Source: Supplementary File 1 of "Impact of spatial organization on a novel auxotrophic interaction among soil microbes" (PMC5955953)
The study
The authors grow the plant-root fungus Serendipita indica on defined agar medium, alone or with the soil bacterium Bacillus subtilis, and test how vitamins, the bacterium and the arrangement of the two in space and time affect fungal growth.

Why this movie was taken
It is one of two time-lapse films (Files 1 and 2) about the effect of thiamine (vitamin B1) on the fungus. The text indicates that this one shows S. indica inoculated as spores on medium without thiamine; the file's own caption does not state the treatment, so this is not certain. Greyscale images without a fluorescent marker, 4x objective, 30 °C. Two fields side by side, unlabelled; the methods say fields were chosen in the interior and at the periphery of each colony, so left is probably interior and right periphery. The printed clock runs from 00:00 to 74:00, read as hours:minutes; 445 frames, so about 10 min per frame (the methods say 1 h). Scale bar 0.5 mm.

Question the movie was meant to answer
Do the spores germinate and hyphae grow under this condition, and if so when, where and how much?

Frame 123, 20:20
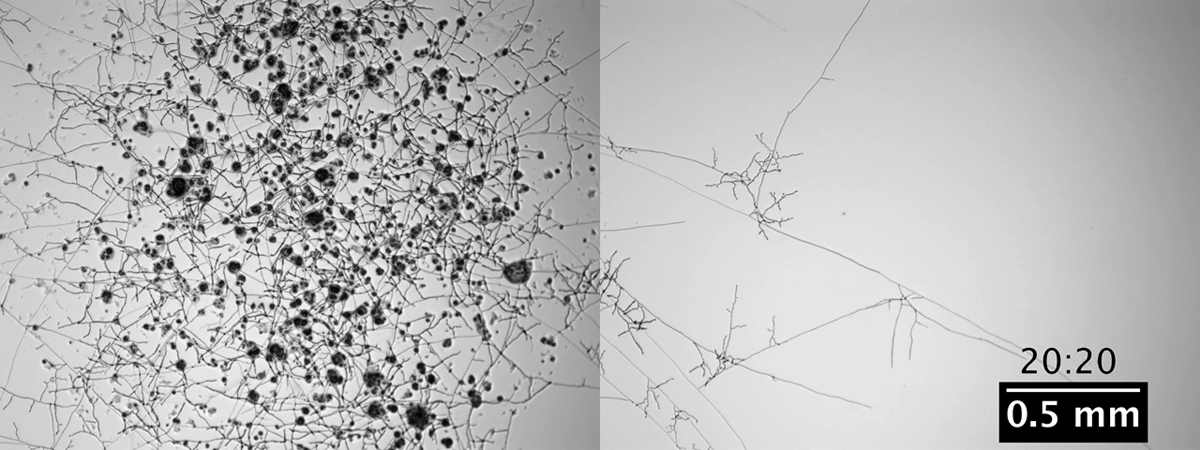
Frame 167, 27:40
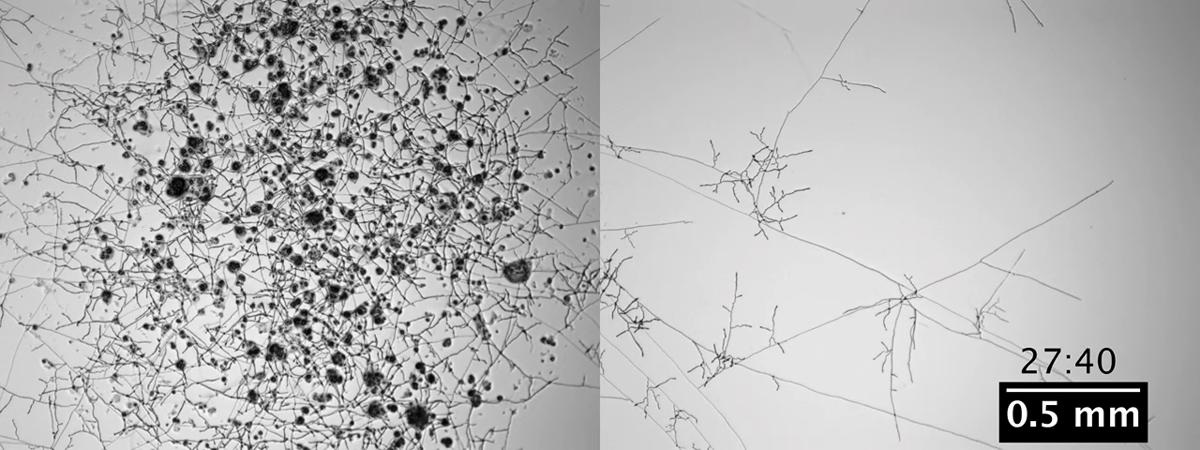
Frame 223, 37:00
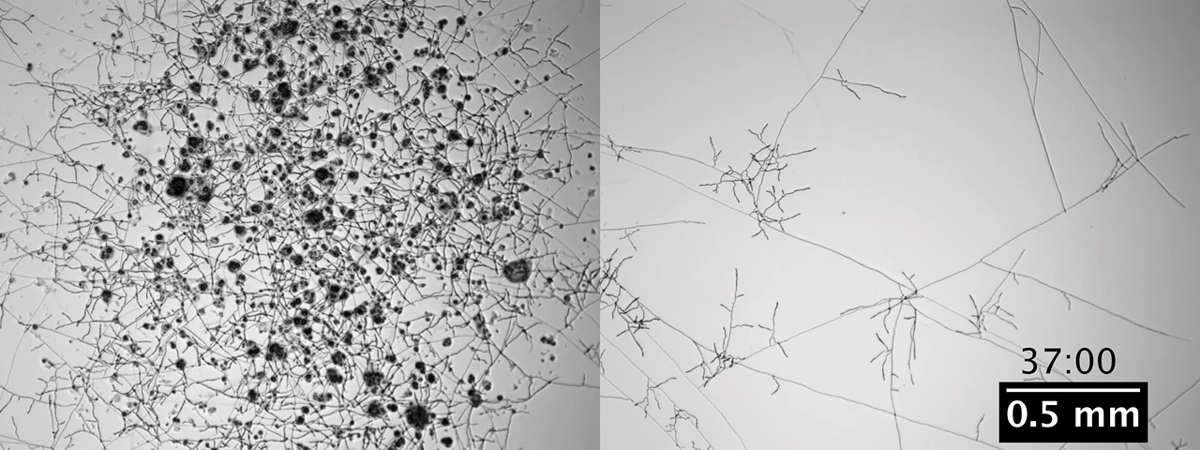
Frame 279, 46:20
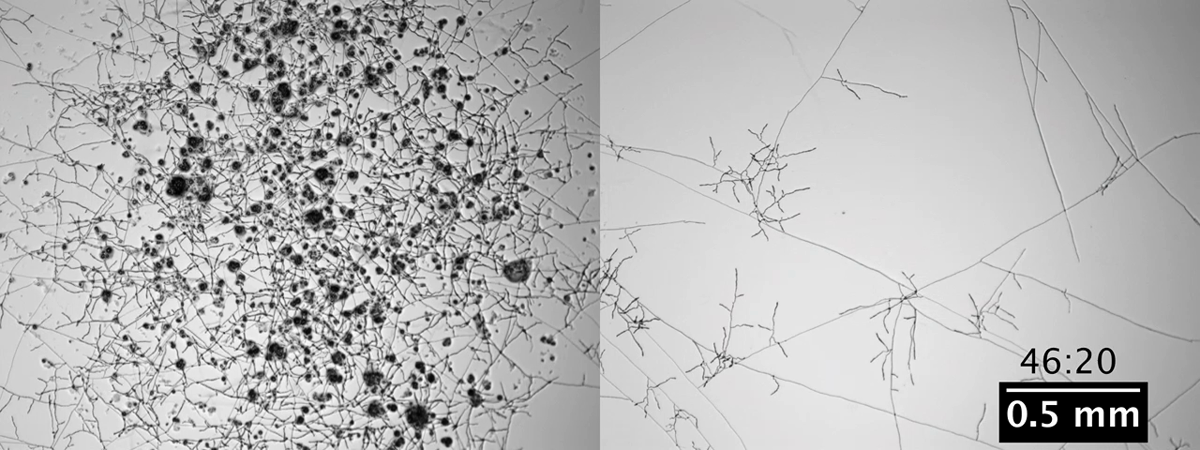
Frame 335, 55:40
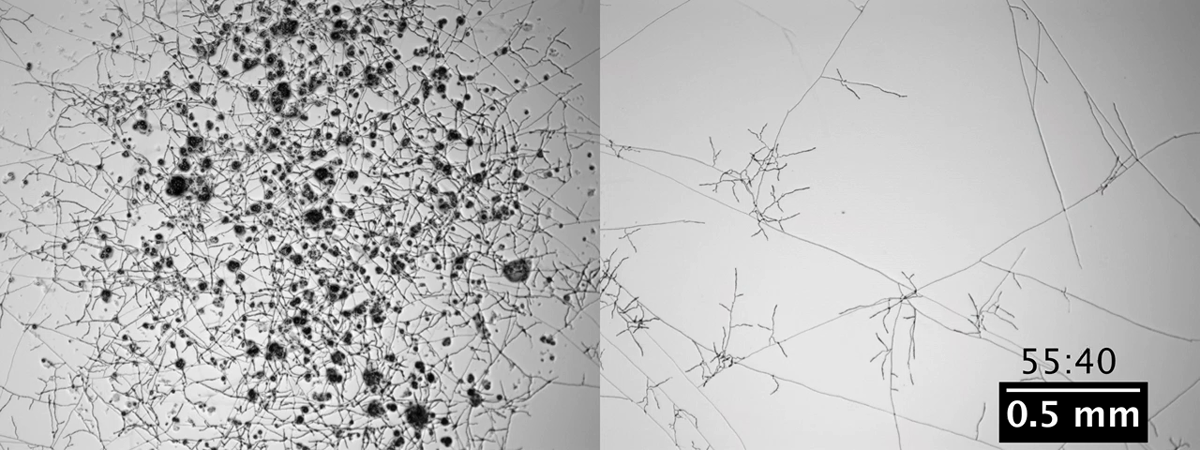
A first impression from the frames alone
Stalled hyphae restart around the time foreign hyphae reach them, while one crossing hypha slows and empties just past the crossing. Four events logged separately fall close together in time and place. Incoming hyphae cross or reach the halted shoot by about 37:00. The shoot sends out a new tip from 36:10. The shoot's pale side branch darkens again at about 39:00-41:40 and then regrows. The incoming hypha that reached the shoot by 37:00 slows after crossing, and from about 41:40 it pales just beyond the crossing while its end stays dark. One explanation covers all four: the hyphae fused at a crossing, and cytoplasm from the incomer was diverted into the starved shoot. Hyphal fusion is known to redistribute cytoplasm in many fungi. That it happened here is inference, because 4x images cannot show fusion. Coincidence during a colony-wide decline is a serious alternative, and the first restart may precede the second contact.

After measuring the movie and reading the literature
Stalled fungal threads revive; contact not shown causal
In a vitamin-starved fungus three halted threads grew again near arriving threads, but the order of events rules against rescue by the thread first blamed, and two halted threads in the vitamin-fed film had already begun to refill before anything visibly touched them.

The film shows Serendipita indica without thiamine, as the supplement states. After frame 229 nearly all growth lay in the outer part, where two hyphae had come in from beyond the field. The first reader proposed that one of them fused with a halted shoot, gave it cytoplasm and emptied beyond the crossing.

The separate events are real. The shoot tip stood still from frame 179 to 216 and then grew. Its side branch faded, darkened from base to tip and regrew at about 254. The left incomer slowed from 236, and 50-60 µm just past its crossing later became almost invisible while the end stayed dark.

The proposed order fails. The left incomer reached the shoot at 222-223, after the shoot had restarted and the side branch had begun to refill. The shoot did not darken beside that crossing. The right incomer arrived earlier, at 203, so it could have been a donor; but it did not pale, and the shoot's end had begun darkening before it came.

Three findings count for contact. All three restarts I saw lie in the joined part of the network. None of 62 stalled inner tips restarted, though age and position differ too. The left incomer's own 70-minute pause ended at frame 190-191, just as another branch closed in and touched at 192. That order, growth slightly before contact, is at the limit of resolution.

Against a need for contact, a tip in the thiamine film paled from 18.9 to 8.5, recovered to 15.3 and restarted about eight frames before anything visibly touched it. A second darkened before contact but budded together with a self-contact. So the pale-refill-restart cycle is seen in 3 of 5 closely examined restarts, but only 1 of 5 is clearly contact-free, and that one is not starved.

Late loss of contrast in this film usually runs inward from tips (21-24 lengths); mid-hypha loss is rare (3-5). The gap at the crossing is thus unusual and its position is unexplained.

I favour withdrawal and return of contents within single hyphae, at modest confidence. The contents, septa and fusion were not imaged. Similar reversible retraction and stop-and-go growth are published for arbuscular mycorrhizal fungi, and empty sections for a basidiomycete. The source text passages and the figures opened do not report these events. Higher magnification with wall and cytoplasm stains, and matched contacted and uncontacted tips, would decide.

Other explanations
1. First reader's version, C fused with A and revived A and D: under 5%. Seen against: A restart and D refilling precede C contact (2 of 2 events); A does not darken at the crossing.
2. B fused with A and supplied A and D: about 20%. For: contact at 203 precedes A restart at 217; D recovery starts at 202-215; late growth is confined to the joined network. Against: A's end darkens before B arrives; B does not pale; the front is slow (0.5 µm/min). Fusion untested.
3. Signalling between approaching hyphae before contact: about 10%. For: C (1-2 frames before E touches) and File 2 tip (358,305), restarting as a hypha passes about 70 µm away. No distance control.
4. Optics or codec for the contrast part: about 10%. For: bright edge on C, codec burst at 245-249. Against: a slow local fall over 190 frames with steady neighbours. It cannot explain tip growth.
5. Emptying driven by the crossing itself (fusion and drainage of C, or local damage): remains open for the gap alone, 1 of 2 incomers crossing A.

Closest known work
PMC10964749 (opened), nearest: arbuscular mycorrhizal hyphae show stop-and-go growth before anastomosis, and reversible cytoplasmic retraction, also in open space, with refilling and a new branch near the tip; reversal about 0.2 µm/min; emptied parts closed by septa. Same: stall, pale, refill, restart at similar slow speed (0.5 µm/min here). Differs: other phylum, contents and septa imaged, not vitamin starvation. Left as new: the same visible sequence in 3 tips of Serendipita indica.
PMC3098242 (opened): Ustilago maydis leaves empty sections behind retraction septa. Same: empty section behind a filled tip. Differs: infectious filaments, no crossing.
PMC10522335 (opened): growth and signal oscillations before fusion in Arthrobotrys flagrans; periods of about 2 min, not hours.
PMC2695808 (not opened; abstract opening): septal closure in Schizophyllum commune depends on conditions.
One search on Serendipita fusion returned no paper on it.

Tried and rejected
Drift or repeated frames: neither. Refilling of A at the C crossing: no rise. "Incomers pale past a crossing": true of C, not B (1 of 2); a local branch crossing D falls on both sides (18 to 14, 19 to 12). First automatic restart list (10 of 247 tracks in File 1, 22 of 131 in File 2 to frame 200): found A and D, missed C's 70-min stall, includes noise; not used as a rate. File 2 counts of stalled tips with new growth include contacts from neighbours and were not classified by contact. First gap detector missed the known C gap and is discarded; the second found it. Of its other mid-hypha hits, those at the crowded left edge and at (357,330) were not checked individually.

